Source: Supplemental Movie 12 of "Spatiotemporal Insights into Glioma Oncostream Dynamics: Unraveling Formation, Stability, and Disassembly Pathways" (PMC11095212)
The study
The authors culture mouse glioma cells as an in vitro model of oncostreams, their name for bundles of aligned, spindle-like cells seen in gliomas. They film the cells by confocal time-lapse and test how cell density, extracellular matrix, drugs and neurotransmitters affect cell organisation and movement.

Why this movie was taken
It belongs to the setting up of the culture method, in which dishes are normally coated with poly-D-lysine and then laminin. Here the dish has poly-D-lysine but no laminin. The cells are GFP+ NPA glioma cells (NRAS-G12V, p53 and ATRX knockdown), derived from a tumour induced in a C57BL/6 mouse. Green is GFP in the tumour cells; the background is black. Single panel, filmed over 45 h; the 271 frames would fit one frame every 10 min, an interval the authors use, but it is not stated for this movie. No clock or scale bar is visible in the first and last frames; the field size and seeding density are not stated.

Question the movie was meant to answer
How do the glioma cells move and arrange themselves over time on a surface without laminin?

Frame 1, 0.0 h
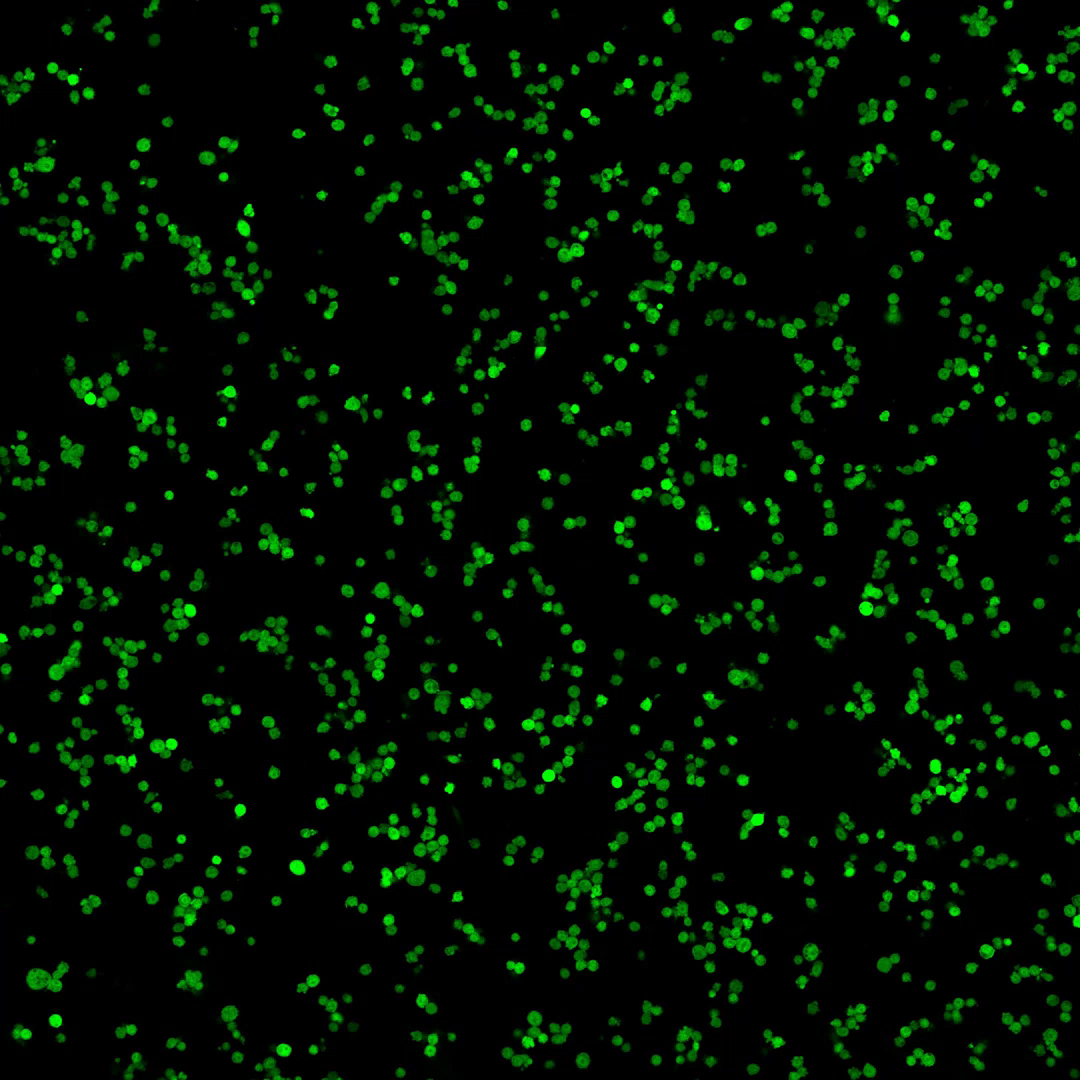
These are mouse glioma cells carrying NRAS-G12V with p53 and ATRX knocked down, a combination that drives growth signalling and weakens damage checkpoints. GFP fills each tumour cell, so it reports cell shape and position but not adhesion or signalling. To crawl, such cells normally grip matrix through integrins, push out actin-based protrusions and pull themselves forward by actomyosin contraction; elongated cells that align with their neighbours can then build the streams the authors study. Laminin is a ligand for several integrins. Poly-D-lysine holds cells mainly by charge, giving them attachment without a specific integrin ligand, although serum, if present, or the cells' own secreted matrix could supply some. The movie therefore asks how far spreading, migration and alignment can go without supplied laminin.

At the start the cells are still rounded, as expected soon after seeding, with little spreading. Many have slightly knobbly outlines, probably blebs or first short protrusions. They sit singly, in pairs and in small clumps or short chains, with bare substrate between, and show no shared orientation. The clumps could reflect incomplete dissociation, settling together or early cell–cell adhesion; one frame cannot separate these, nor show whether any cell is moving.

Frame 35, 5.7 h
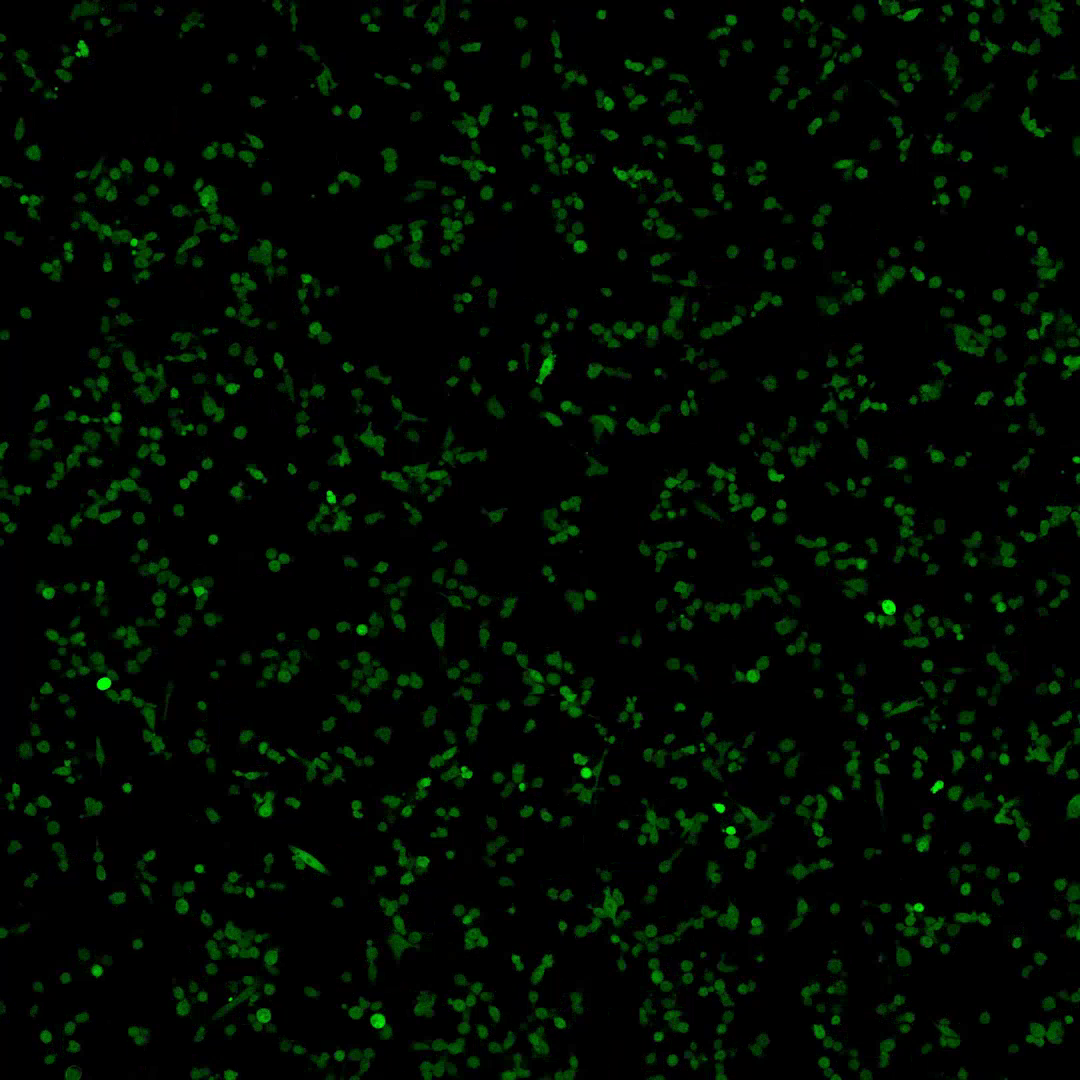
A minority of the glioma cells are now polarising on poly-D-lysine alone, so supplied laminin is not strictly required to start elongating. Most stayed round for the first two hours or so. Scattered spindles and cells with tapered processes appeared from about 2.3 h and are more numerous now, though most cells remain rounded or only slightly spread. The delay probably reflects time to build actin protrusions and adhesions, perhaps on matrix from serum or the cells themselves; GFP cannot show which.

The cells also changed places: small clumps and chains regrouped, and cells entered bare patches, while one bright round cell stayed nearly in place. Movement increased as cells polarised: about 45% of cell bodies lay within a quarter of a cell diameter of a previous position after ten minutes at the start, but under 30% from 4 h on. The field as a whole hardly shifted after the first ten minutes. Active crawling is therefore probably growing, although local drift of loosely held cells could add to it. The spindles point in different directions, with no stream yet. Cells dimmed mostly before elongating, so bleaching or focus may contribute alongside flattening.

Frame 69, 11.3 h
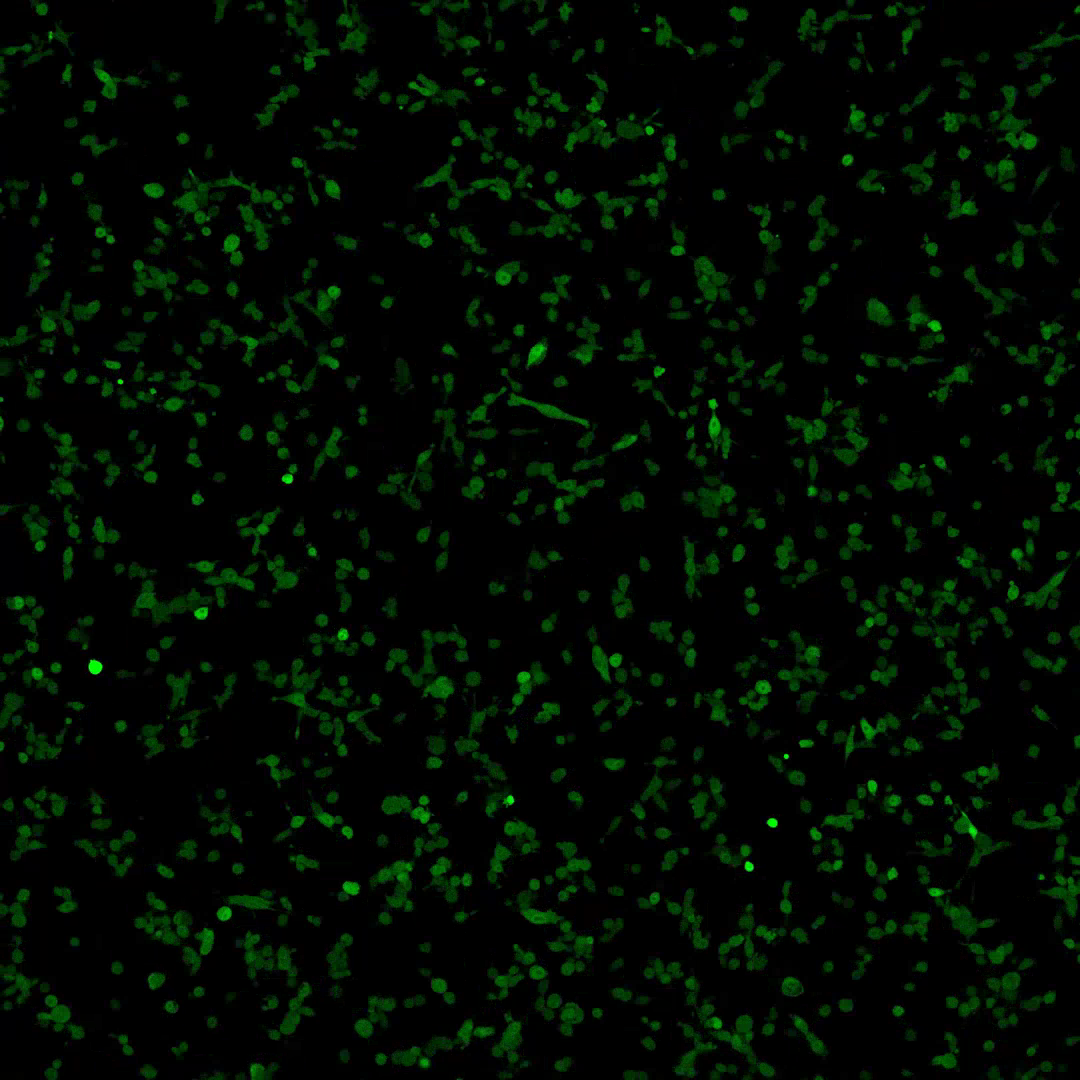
Spreading and elongation continue slowly without supplied laminin, but the population remains mixed: more cells taper, flatten or extend processes at 11.3 h, while most stay round or only slightly spread. Long thin spindles come and go. Several were conspicuous around 9.5–10.3 h and had left or changed shape by 11.3 h, while near the middle of the field a tapered cell drew out into a very long spindle between about 10.8 and 11.3 h. Polarity or adhesion may therefore be short-lived, probably because integrin ligand is scarce or patchy.

This is the cells' most restless period: around 8–11 h fewer than a quarter of cell bodies lie within a quarter of a cell diameter of a previous position ten minutes later. Yet a few hold on. One bright cell near the middle of the field stayed almost in place, alternating between spindle and compact shapes, and a bright round cell lower in the field held its place until about 11 h. A drift carrying the whole field is therefore unlikely, though loosely held cells may still be displaced by medium movement. Elongation also does not by itself mean migration; a spindle can be anchored.

Spindles still point in varied directions, and neighbours form only small, changing clusters, so spreading has not led to a stream.

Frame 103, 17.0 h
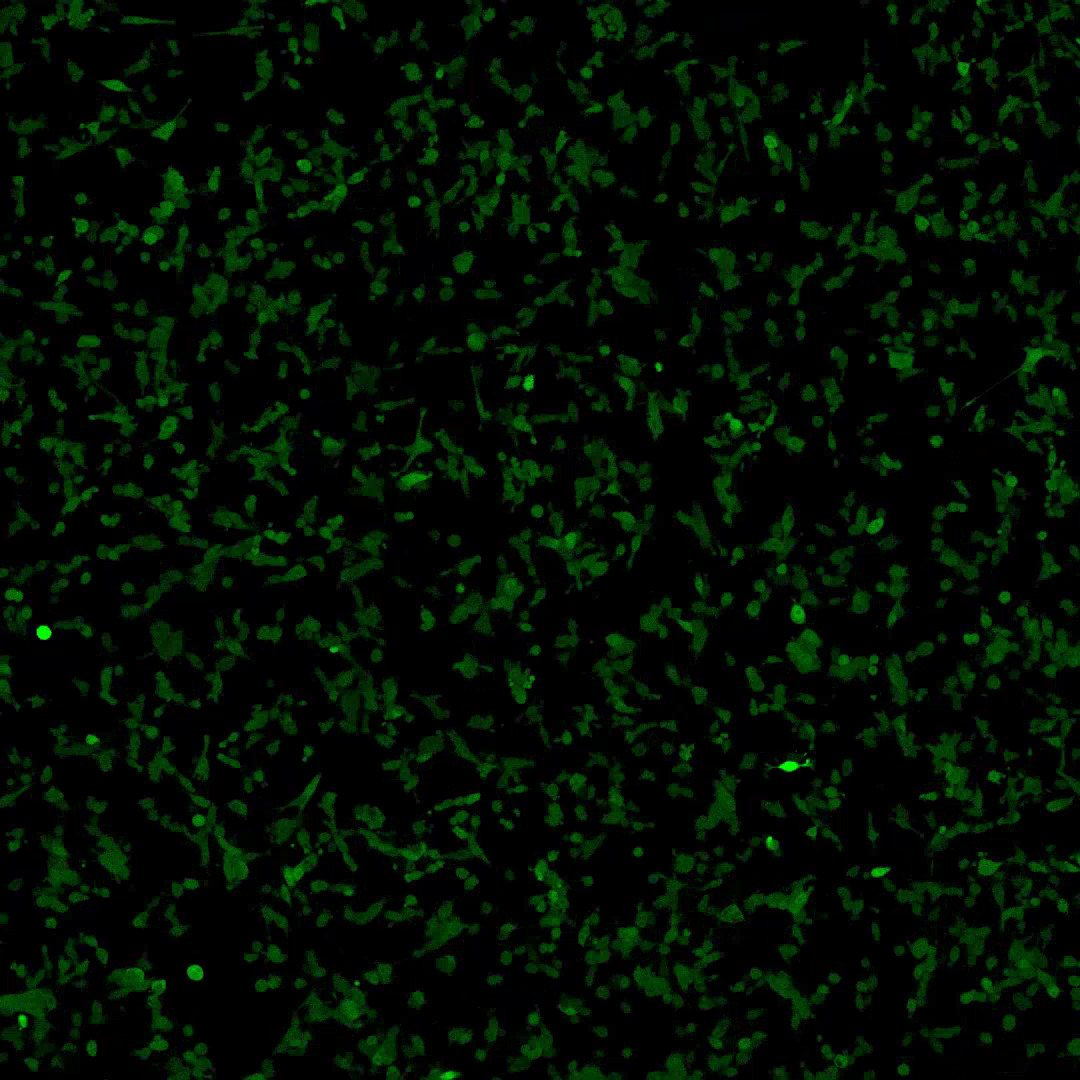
More of the glioma cells are now gripping the surface: flattened, tapered and irregular shapes have become much commoner, while round cells, still numerous, no longer dominate. The shift is gradual, suggesting slowly accumulating adhesion, perhaps on self-deposited matrix, rather than a sudden trigger. Cells now cover about 28% of the field, against 21% at 11.3 h. Division adds to the spreading: one smooth round cell lengthens at 15.2 h and is two touching round cells by 15.3 h, which then become angular and move apart. Resolvable cell bodies also rise from roughly 1,100 to 1,250, a minimum because touching cells merge.

Individual cells reverse their shape. One bright cell was irregular and tapered at 12.5–13.8 h, compact at about 14.5–15 h, had a process by 15.2 h and was a spindle with processes at both ends by 17.0 h. The smaller bright cell beside it was already there at 11.3 h, so their later parting was two neighbours separating, not a division. Another bright cell, near the field's edge, was mostly compact but briefly a long spindle at 16.5 h.

The long central spindle was gone by 11.7 h, so its anchorage was temporary; the bright anchored cell beside it then sent out a long tail in a crossing direction. Neighbours form short chains and patches, but with orientations still mixed, no stream has emerged.

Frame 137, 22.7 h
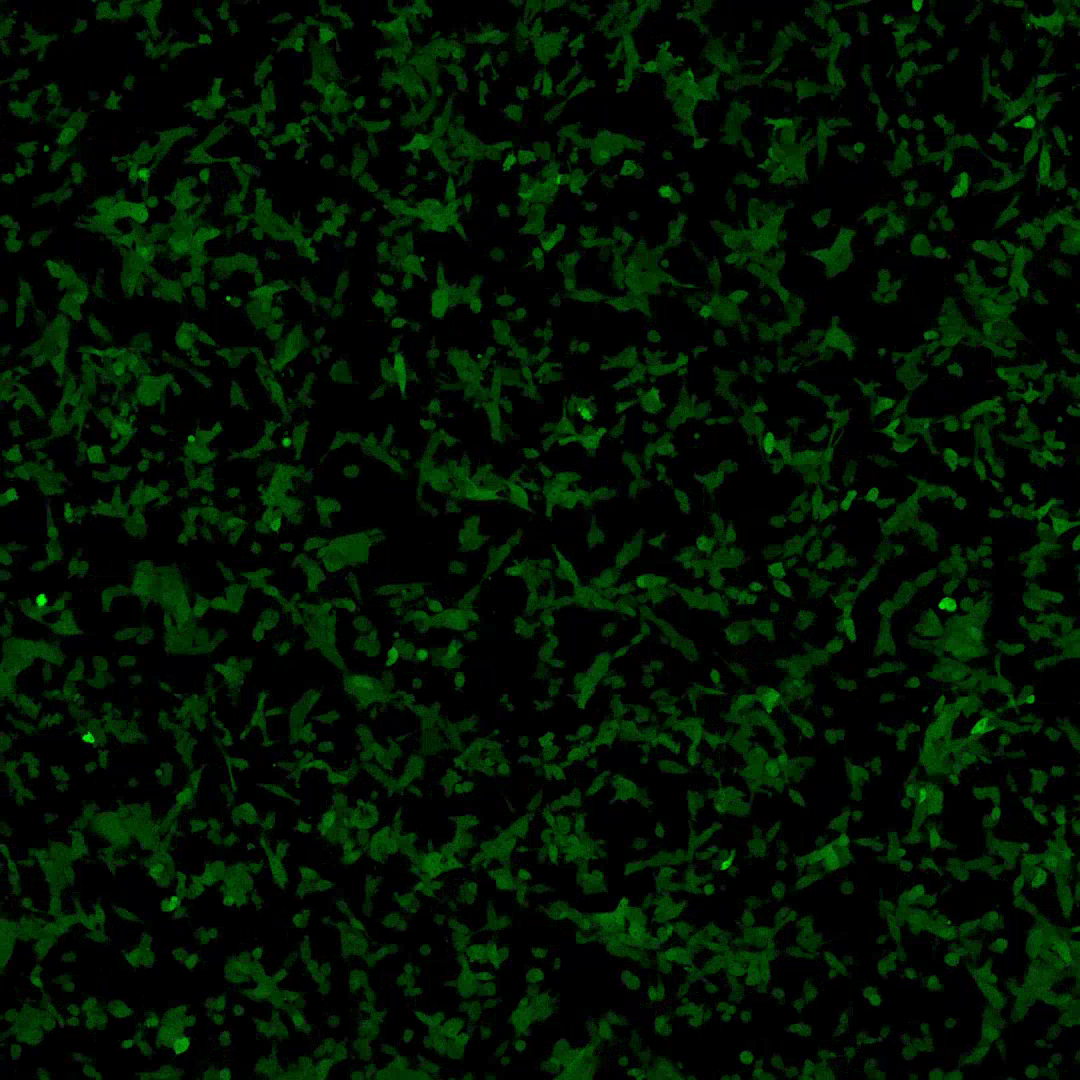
The glioma cells keep gaining grip without supplied laminin: flattened, angular and tapered cells now predominate, many joined in broad patches or short branching chains, with round cells a scattered minority. Coverage climbs steadily, from about 28% to 39% of the field, as expected if ligand or the cells' own matrix slowly accumulates and cells divide, though GFP cannot show the adhesion. The broadest patches could be single well-spread cells or several touching ones.

Spreading remains reversible in single cells. The bright spindle retracted into a compact body with many short protrusions by 17.7–18.2 h and then stretched out again from 18.8 h, remaining one cell of similar size throughout. That is retraction and re-extension, not division; the smaller bright cell nearby was a separate neighbour. By 19.7 h the bright cell had disappeared, probably out of the focal plane. The bright cell near the edge was round at 17.2 h, lengthened while moving about three cell diameters by 17.8 h, was round again from 18.0 h, and became irregular for a moment at 19.8 h with little further travel. Elongation thus accompanied movement only some of the time.

Some neighbouring spindles now lie roughly parallel, perhaps through contact guidance, but orientations differ between patches and bare gaps persist: local alignment at most, not a stream.

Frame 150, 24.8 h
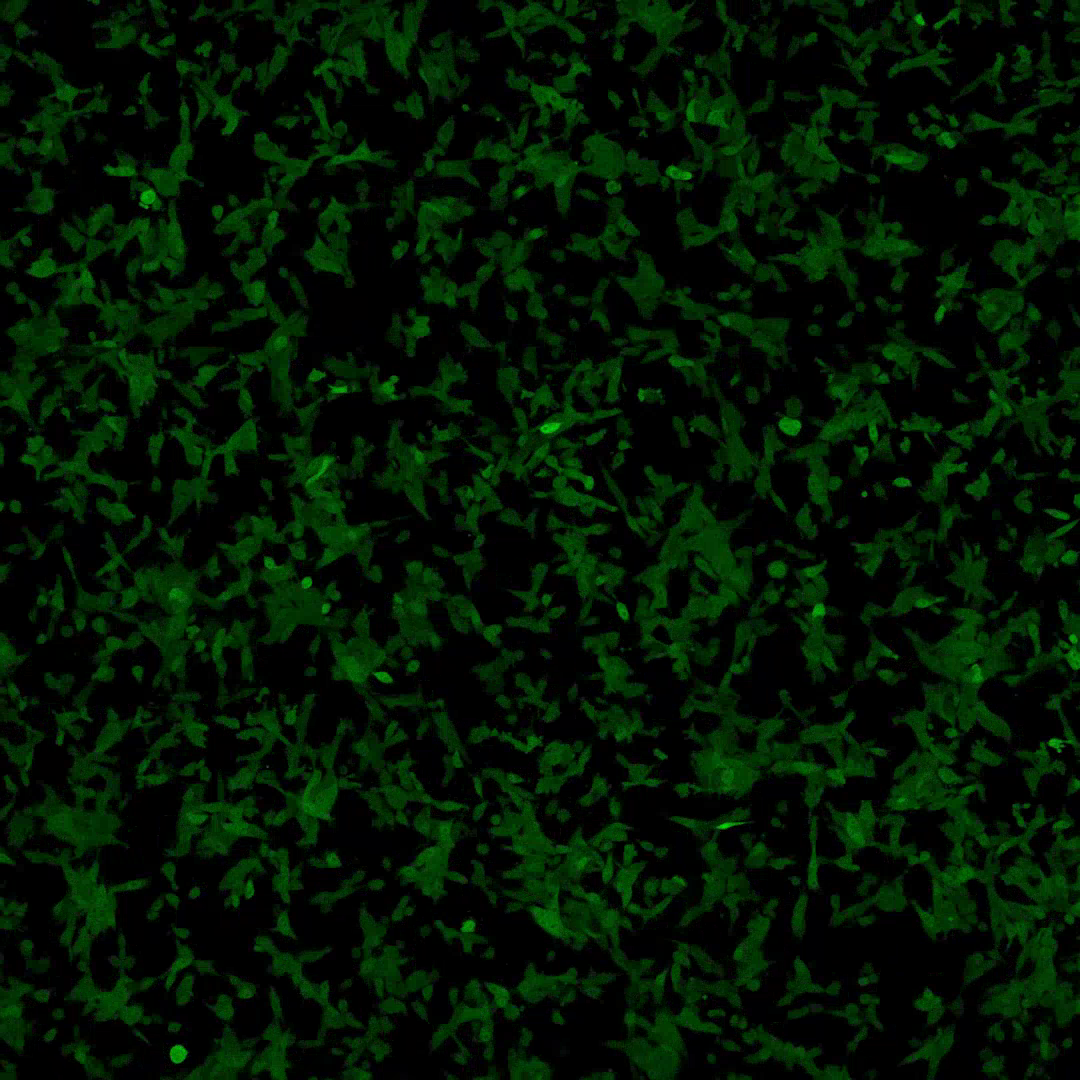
The glioma cells are strengthening their spread, attached state, but attachment has not organised them: angular and multi-pointed shapes are commoner at 24.8 h and round cells fewer, and cells cover about 44% of the field, yet spindles still point in mixed directions and bare gaps remain. The broadest patches stay roughly in place while their margins change, so protrusion and retraction may largely balance there.

Individual cells show elongation with and without travel. Near one edge of the field, a bright angular cell drew out into a long spindle by 23.5–24.2 h, advanced along its long axis, then became compact and irregular. This fits extension followed by rear retraction, probably driven by actomyosin. A central bright cell elongated by 23.0 h but barely moved, shortening by 24.8 h.

Elsewhere, a short bright rod rounded up by 23.5 h, shrank to a dot by 24.0 h and was gone soon after. It may have detached and left the focal plane, or died. The bright spindle seen nearby from 24.2 h was not its product: it grew from a separate bright spot on a spread neighbour, visible since 23.0 h.

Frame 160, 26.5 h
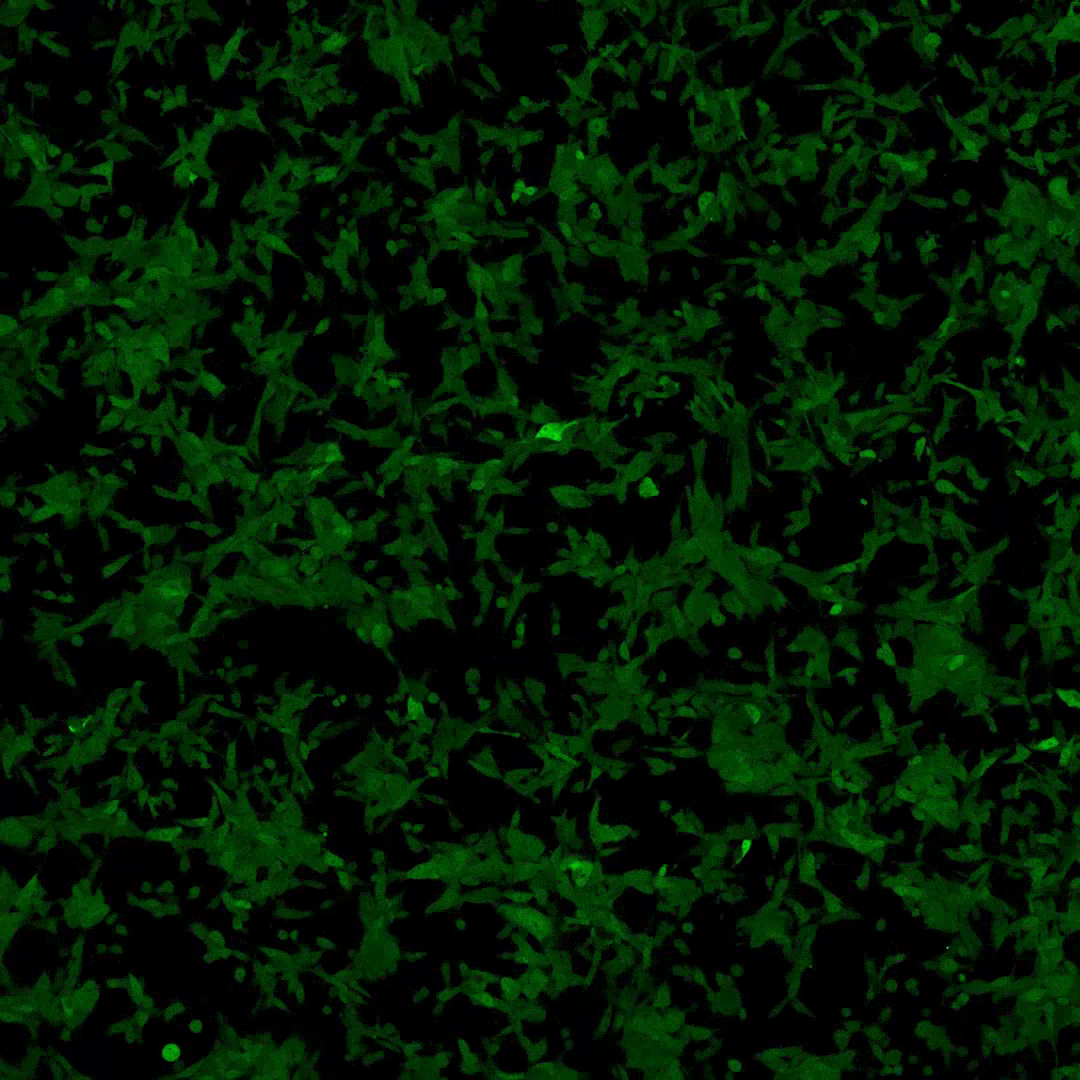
The glioma cells are beginning to gather into joined patches, a kind of organisation the previous note did not see. Below one left-hand band, scattered cells at 24.8 h give way to a broad bare gap by 26.5 h. The band thickens and becomes more continuous, with the clearest rearrangement after 25.3 h. Local clearing does not mean overall retreat: total coverage still rises, from about 44% to 50%, and densely filled regions more than double, so cells are spreading and accumulating while they rearrange. Several larger patches show internal boundaries, favouring groups of touching, partly overlapping cells over single giant ones.

Cells probably move toward or stay beside neighbours because cell–cell adhesion and actomyosin pulling now compete well with their grip on a laminin-free surface. The cell pattern also begins to persist from one hour to the next, as expected if contact slows cells. Local matrix deposited by the cells could also hold them, and detachment might help clear the gaps. GFP cannot distinguish these.

The central bright cell lengthened, then became compact and angular almost in place, and a bright cell near the field's edge stayed round, so grip still differs between cells. Some patches are elongated, but pointed cells and processes still face many directions: this is clustering, not yet a stream.

